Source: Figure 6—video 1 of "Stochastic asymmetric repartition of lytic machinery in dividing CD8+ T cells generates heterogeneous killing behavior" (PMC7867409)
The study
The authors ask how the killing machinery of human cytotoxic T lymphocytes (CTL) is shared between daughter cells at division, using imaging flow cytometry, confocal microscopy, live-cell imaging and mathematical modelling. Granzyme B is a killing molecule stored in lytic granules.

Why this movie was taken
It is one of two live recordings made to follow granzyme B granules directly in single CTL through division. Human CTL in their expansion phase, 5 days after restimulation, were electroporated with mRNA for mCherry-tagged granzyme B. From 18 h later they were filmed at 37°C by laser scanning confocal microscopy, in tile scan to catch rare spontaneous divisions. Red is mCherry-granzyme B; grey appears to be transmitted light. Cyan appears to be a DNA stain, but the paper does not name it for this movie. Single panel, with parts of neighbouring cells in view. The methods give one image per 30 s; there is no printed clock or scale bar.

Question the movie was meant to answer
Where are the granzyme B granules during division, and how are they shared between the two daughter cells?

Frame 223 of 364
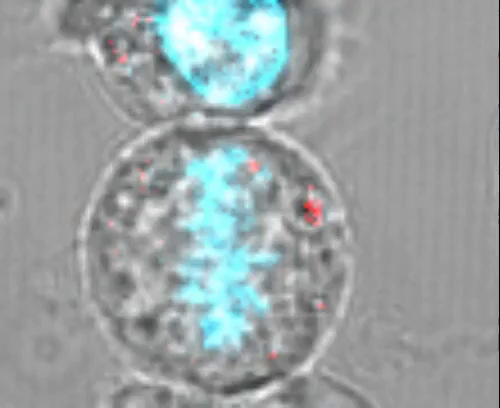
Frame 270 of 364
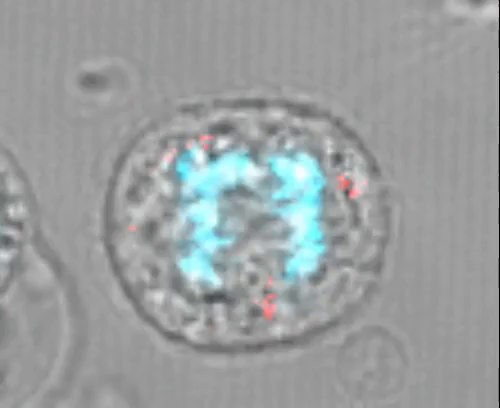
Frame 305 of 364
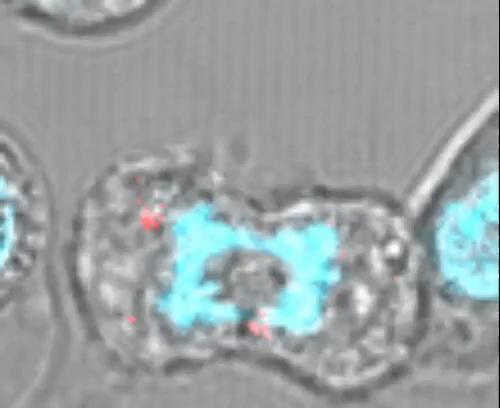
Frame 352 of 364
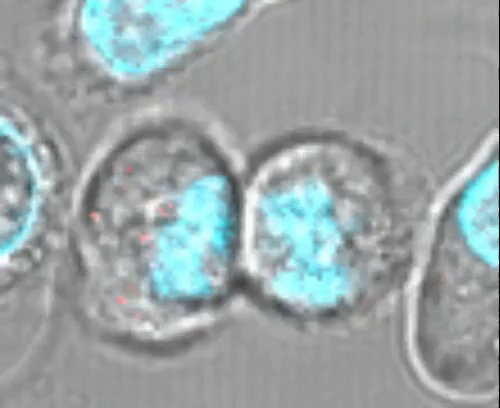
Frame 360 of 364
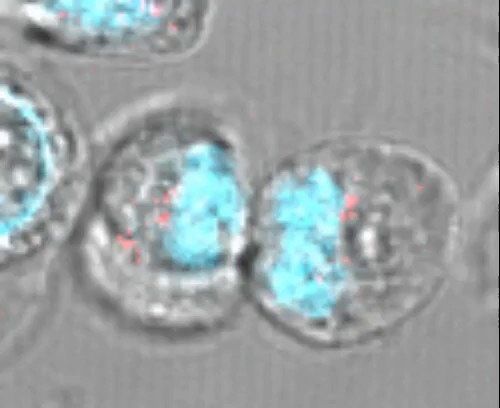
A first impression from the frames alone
One granzyme B cluster stays at the cell equator from metaphase until the furrow closes. Seen: a compact granzyme B group sits beside the same plate end (236, 247, 257), lies next to or between the separating sets on that edge (267-288), shrinks but stays near the furrow (298, 305), and puncta lie at the neck (318). Other puncta come and go, but this group recurs for about 9 min. A far-side group near the corresponding plate end at 154-185 could be an earlier stage of it, though the link is broken at 195-223. Established: spindle microtubules and cortical actin can hold or exclude endolysosomal organelles in mitosis. Inference: a clump held at the equator is inherited according to small differences in furrow position, or is torn in two, so it could add more daughter-to-daughter variation than independently placed granules would.

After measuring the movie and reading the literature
Killing-granule clump sits where the cell splits
In 2 of 2 filmed killer T cells with labelled granzyme B, a clump of granules lies near one end of the chromosome plate and later at the edge of the coming split, but two cells cannot show whether it is held there or is there by chance.

A killer T cell must divide a small stock of lytic granules between two daughters. The first reader saw one granzyme B clump stay at the equator from metaphase until the furrow closed. Two tests that this needs, whole-volume tracking and a cytoskeletal marker, are unavailable, so holding at the equator is untested. The positional core is partly confirmed.

The file holds 85 distinct images, each shown four or five times; the claim rests on about 20 images over roughly 10-12 minutes. A compact group lies beside the lower plate end from frame 228 and comes to lie between the separating chromosome sets. Its edge box holds 284-612 red pixels in 14 of 14 images at 228-283. Over 228-305 the criterion is met in 16 of 19 images, against 1 of 19 on the opposite edge and 6.6 expected under independent rotation. The group then falls to 60-88 pixels in 3 of 3 images at 288-296 and recovers partly. At 309-322 the right daughter is out of focus, so one object through to the neck is not shown.

The other granzyme B movie repeats the picture: 11 of 11 metaphase images, thinning at anaphase onset, 11 of 11 later images at the midzone edge, then passage through the neck, by eye mostly into the richer daughter. Of LysoTracker divisions, one in video 5 shows bright vesicles between the chromosome sets; another there and the one in video 3 do not.

Several measurements speak against a special equatorial place. The clump is off-centre in metaphase (s 0.24-0.34). The biggest cluster lies in the equatorial quarter in only 7 of 28 images. Equatorial red matches area over 189-305 (0.21 against 0.22), with mild excess over 236-305 (0.26 against 0.20). Video 2 is enriched (0.41 against 0.25). Two cells, chosen by the authors and apparently imaged in one plane, cannot separate anchoring from a slow clump that happened to lie near a plate end.

The source partly contains this. It reports clustering and models correlated inheritance, yet denies a pattern close to the furrow, while Figure 6A and 6B show red groups at the midzone edge. The nearest opened result elsewhere is HeLa lysosomes at midzone microtubules and poles in late cytokinesis. What is left as new is a granzyme B clump kept near one equatorial edge from metaphase into anaphase in 2 human cells. It is a new case of a known kind, and no evidence against random partition.

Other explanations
1. Active holding at the equator or midzone recruitment by central-spindle microtubules or equatorial actin (about 20%). For: 2 of 2 granzyme B cells; 1 of 2 LysoTracker divisions in video 5 has bright vesicles between chromatin sets; HeLa lysosomes are reported at midzone microtubules and spindle poles. Video 2 is enriched at the equator overall (0.41 against 0.25; 24/34 images). Against: main movie not enriched over 189-305 (0.21 against 0.22), equally large clumps elsewhere, one video 5 division and video 3 without it. No cytoskeletal marker.
2. Different granules drifting through one optical slice (about 12% for 228-283; considerably more likely for 288-318). For: apparently a single plane, dimming at 288-296, focus change at 309-322. Against: the independent-rotation null fails, although slow exchange of granules at one place would pass that test.
3. Display or compression artefact (under 3%). Against: red groups at the midzone edge also appear in the dark-background panels of Figure 6A (small, at a time matching about frame 300-305) and 6B (large). Duplicate frames inflate time points, not signal.
4. mCherry aggregates rather than lytic granules: not excluded, no second marker. In video 2 granular texture in transmitted light lies in the same half as the red.

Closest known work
Nearest opened: PMC3749163: HeLa Lamp-1 lysosomes lie predominantly at bundled midzone microtubules and spindle poles in late cytokinesis. Same: lysosomal organelles at the midzone. Different: fixed HeLa cells, late stage; no clump followed from metaphase. What is left as new: a granzyme B clump kept near one equatorial edge from metaphase into anaphase in 2 human CTL.
PMC7867409 (source, opened): clustering and correlation modelled; furrow pattern denied.
PMC6664238 (review, opened): endosomes and lysosomes gather near the MTOC in cytokinesis, recycling endosomes move to the furrow in anaphase (citing Bergeland 2001, not opened).
PMC8836802 (opened by keyword): asymmetric lysosome inheritance in human neural stem cells; no equatorial clump in the passages returned.
PMC6957743 (opened by keyword): leaky lysosomes close to chromatin early in mitosis, later peripheral or gone; other cells and marker.
PMC6163544 (search opening only): RAB5 early endosomes on the metaphase spindle.
The search was limited to open PMC titles and abstracts.

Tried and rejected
General equatorial enrichment: not found in the main movie over 189-305 (0.21 against 0.22), mild over 236-305 (0.26 against 0.20), present in video 2 (0.41 against 0.25). One object throughout: rejected as shown for 198-228 and 288-318. Automatic axes in video 2 fail at about 206-228, where chromatin is a ring or one set is out of focus, so those rows count for little and fixed axes were used in a check, which skipped 202-223. Daughter shares were measured in neither granzyme B movie. LysoTracker movies were judged by eye only: re-rendered views, few images per division. The last lines of a check were cut off, so its threshold checks for the window 189-236 alone and for video 2 at threshold 45, zone 0.3 were not seen. No placement model for preference was run.

